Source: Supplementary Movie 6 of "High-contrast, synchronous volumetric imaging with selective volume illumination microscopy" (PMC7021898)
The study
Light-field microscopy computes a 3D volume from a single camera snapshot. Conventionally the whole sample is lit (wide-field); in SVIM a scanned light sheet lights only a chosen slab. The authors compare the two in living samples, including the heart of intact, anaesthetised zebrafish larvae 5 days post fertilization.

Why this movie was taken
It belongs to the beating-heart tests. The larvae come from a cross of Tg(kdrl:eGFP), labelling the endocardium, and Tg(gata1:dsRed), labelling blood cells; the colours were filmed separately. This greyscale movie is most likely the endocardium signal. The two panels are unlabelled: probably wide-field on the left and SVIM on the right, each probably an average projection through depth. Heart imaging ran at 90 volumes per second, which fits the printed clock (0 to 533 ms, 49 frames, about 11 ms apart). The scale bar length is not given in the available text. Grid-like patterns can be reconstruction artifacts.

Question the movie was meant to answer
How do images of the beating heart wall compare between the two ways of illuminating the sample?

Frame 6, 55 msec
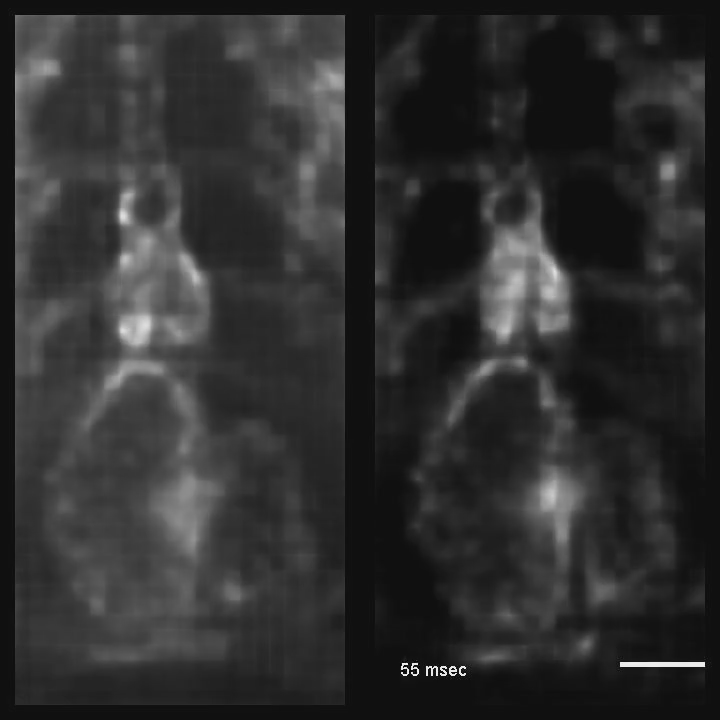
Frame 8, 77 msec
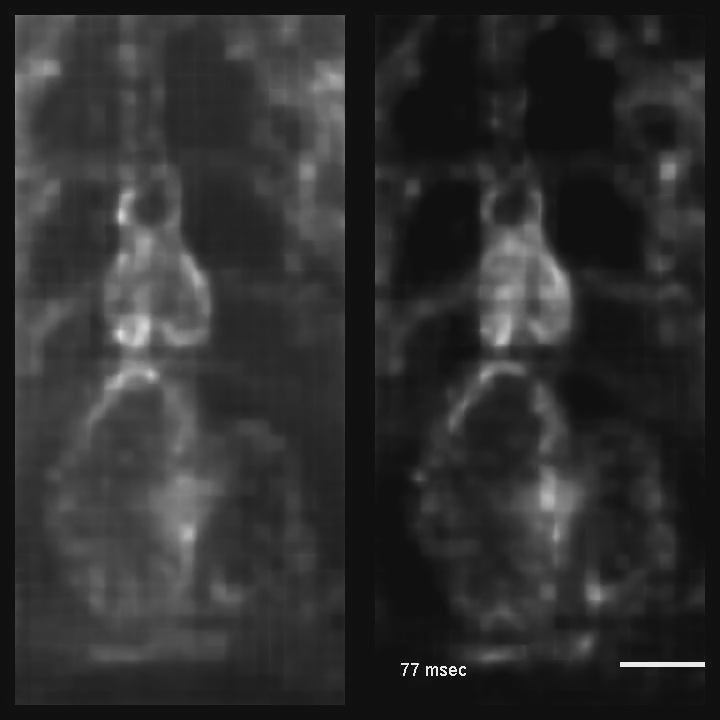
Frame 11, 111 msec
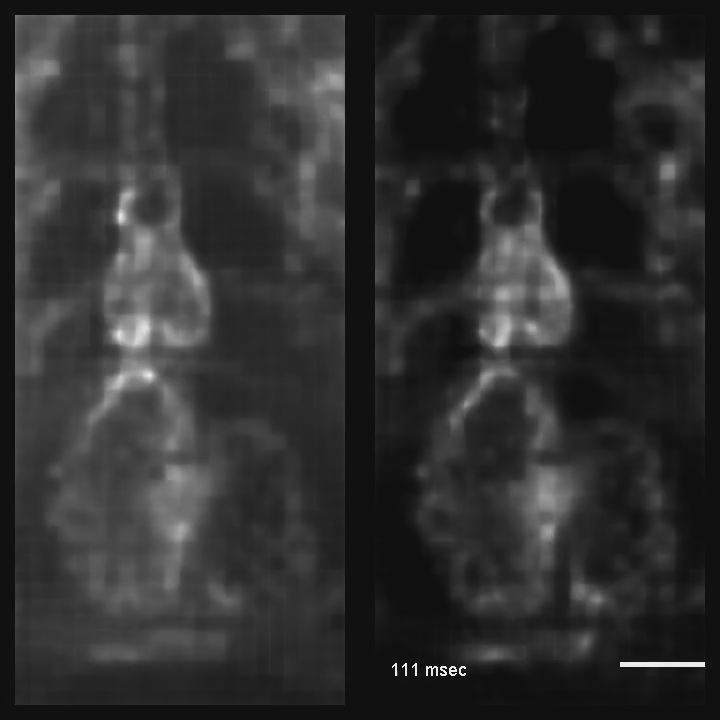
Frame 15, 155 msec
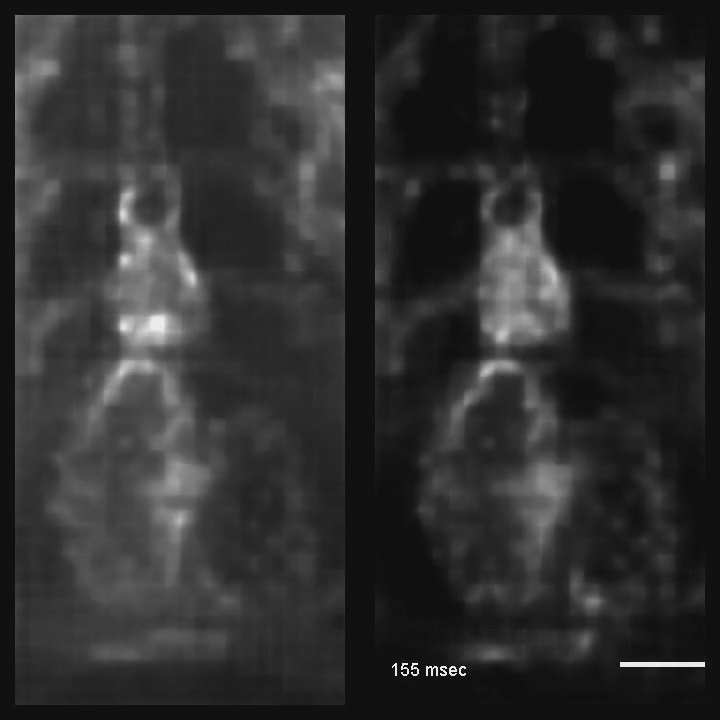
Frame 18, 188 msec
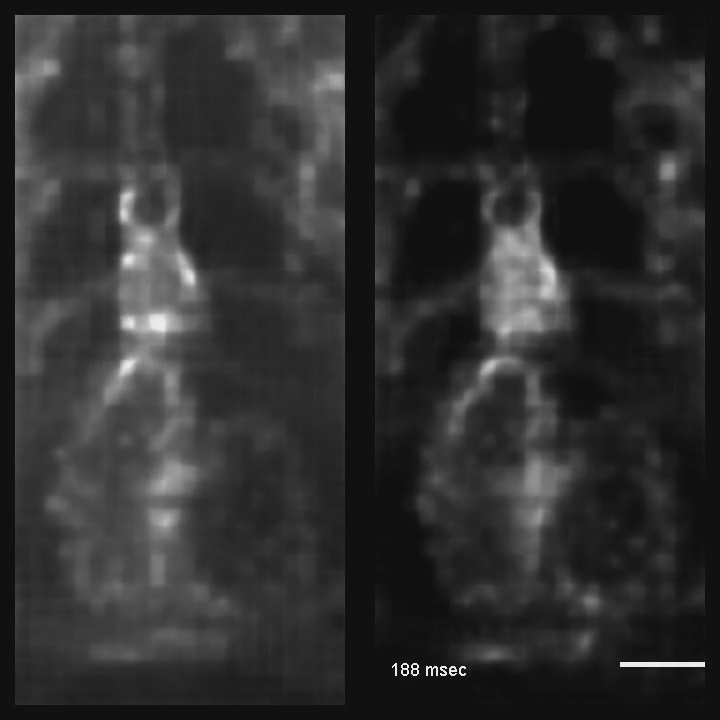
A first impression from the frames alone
Ventricular narrowing travels from outflow to far end, but relaxation is almost synchronous. Seen: in both beats the outflow end retracts and its arch narrows first (frames 5-8, 29-31). The wall below the AV canal then moves inward (8-11, 31-35), and the far end draws up last (about 10-13, 34-37). In relaxation all regions open within about one or two frames (21-24, 45-47). Known: ventricular activation in larvae is generally reported to end at the outflow, so an outflow-first shape change is not the expected order. Inference: early pressure may distort the compliant outflow region, or the bulbus tether or twist may move it, before local muscle shortens. A real regional difference in shortening is also possible.

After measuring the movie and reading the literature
The heart chamber shifts in sequence, narrows together
In this young zebrafish heart the outlet end of the ventricle moves down before the far end moves up in all four beats examined, but both ends narrow at about the same time, so the movie does not show a narrowing wave travelling from the outlet.

The movie shows the endocardium of a larval zebrafish heart for two beats of about 260 ms in each panel. The panels are separate wide-field and SVIM recordings, matched in time afterwards and shown as depth averages. Four beats, apparently from one heart, can be compared.

The test that matters came out against the headline. To the eye, and in simple edge traces, the outflow arch narrows and the far end follows 3-5 frames later. Those traces mix narrowing with displacement. Registering each end separately, with its own shift, rotation and stretch, shows both ends half-narrowed at about the same time: arch at frames 7.7, 31.1, 6.3 and 29.6; far end at 7.4, 31.5, 6.2 and 28.8. Other far-end patches give the same answer within -1.7 to +2.5 frames, and a built-in three-frame delay was recovered as 2.7. Narrowing therefore does not visibly travel.

What is sequential is motion along the long axis. In 4 of 4 beats the arch moves down first and the far end moves up 4-5 frames (about 45-60 ms) later. A simulated ventricle that contracts all at once, sampled in 15 px blocks, gives false edge-based lags averaging under one frame, with single cases up to about two or three, so blocks do not explain this lag. One exception remains: in both SVIM beats the far end starts to narrow 1-2 frames later and then catches up. That is within the size of block error.

The arch moves as the bulbus widens and drifts back as the bulbus empties, so ejection has begun and a pre-ejection bulge is unlikely. That the bulbus pushes or tethers the arch is inferred from timing. Twist and depth motion cannot be tested in a projection, and endocardium is not muscle.

The rest of the description is mixed. The AV-side wall starts between the two ends but finishes last, so there is no three-step order. Relaxation is close to synchronous, except that the arch top begins to return about ten frames earlier.

Movie 4, at another magnification and beat rate, repeats the arch descent before the far-end rise in 3 of 3 cycles, with little lead in narrowing. Movie 7 cannot decide.

The source-paper passages, Fig. 3, Supplementary Fig. 7 and the searched peer review file contain no regional wall timing. PMC8284633 already reports segmental differences in larval ventricular motion, with contraction from the apex; PMC2430899 maps calcium from outer curvature to base. This movie does not contradict either. The finding is mostly ordinary displacement of the ventricle during ejection.

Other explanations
(1) Real but small regional delay in narrowing (10-20 ms at onset): supported by 2 of 2 SVIM beats at onset, not by half-times in any consistent way. About 12%.
(2) Rotation about the long axis or depth motion altering the projected outline: not testable in a 2D average projection; in-plane rotation fitted to the arch is only about 0-5 degrees. About 10%; may add to the best explanation.
(3) Muscle activation or shortening starting at the outflow end: argued against by synchronous narrowing and by published calcium order. No muscle or activation marker here. About 4%.
(4) Pre-ejection pressure bulge: contradicted, bulbus already filling. About 2%.
(5) Reconstruction blocks: in a simulated ventricle contracting all at once and sampled in 15 px blocks, false lags averaged -0.3 to -0.5 frame but single cases ranged from -3.0 to +2.1. This can explain small lags, not the 4-5 frame lag in along-axis displacement. About 2% as the whole cause.

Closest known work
Nearest: PMC8284633 (passages opened). Four-segment myocardial velocities in larval zebrafish ventricle, with segment differences in systole and diastole; says contraction propagated from the apex. Same: regional differences in ventricular wall motion. Differs: myocardial label, main analysis at 3 dpf, no outflow-first displacement in the passages read. What is left as new is only the order of along-axis displacement (arch down, then far end up) in this 5 dpf heart.
PMC2430899 (passages opened): calcium at 100 hpf goes from outer curvature to base. Activation, not wall motion.
PMC10283270 (passages opened): nuclear tracking at 3 and 7 dpf, regional displacement; no such order in the passages read.
PMC8771564 (passages opened): calcium with contraction; passages concern atrium-ventricle delay.

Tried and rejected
My first draft read the early co-moving arch width as a real regional difference; separate registration of the two ends did not bear that out and the claim was withdrawn. Radial edges on the left wall, upper right and bottom-left were unreliable; the wide-field bottom ridge stuck in beat 2 and the y=580 ridge jumped to the atrium. Regional image change is contaminated by spill. Blood emptying by thirds in Movie 7 does not separate the models. Movie 4 regional image change was unusable; its edges begin beside frames with endocardium switched off, and its left edge locked on the drawn box. Not possible here: 3D strain, a muscle marker, calcium or voltage, and a larva known to be different.

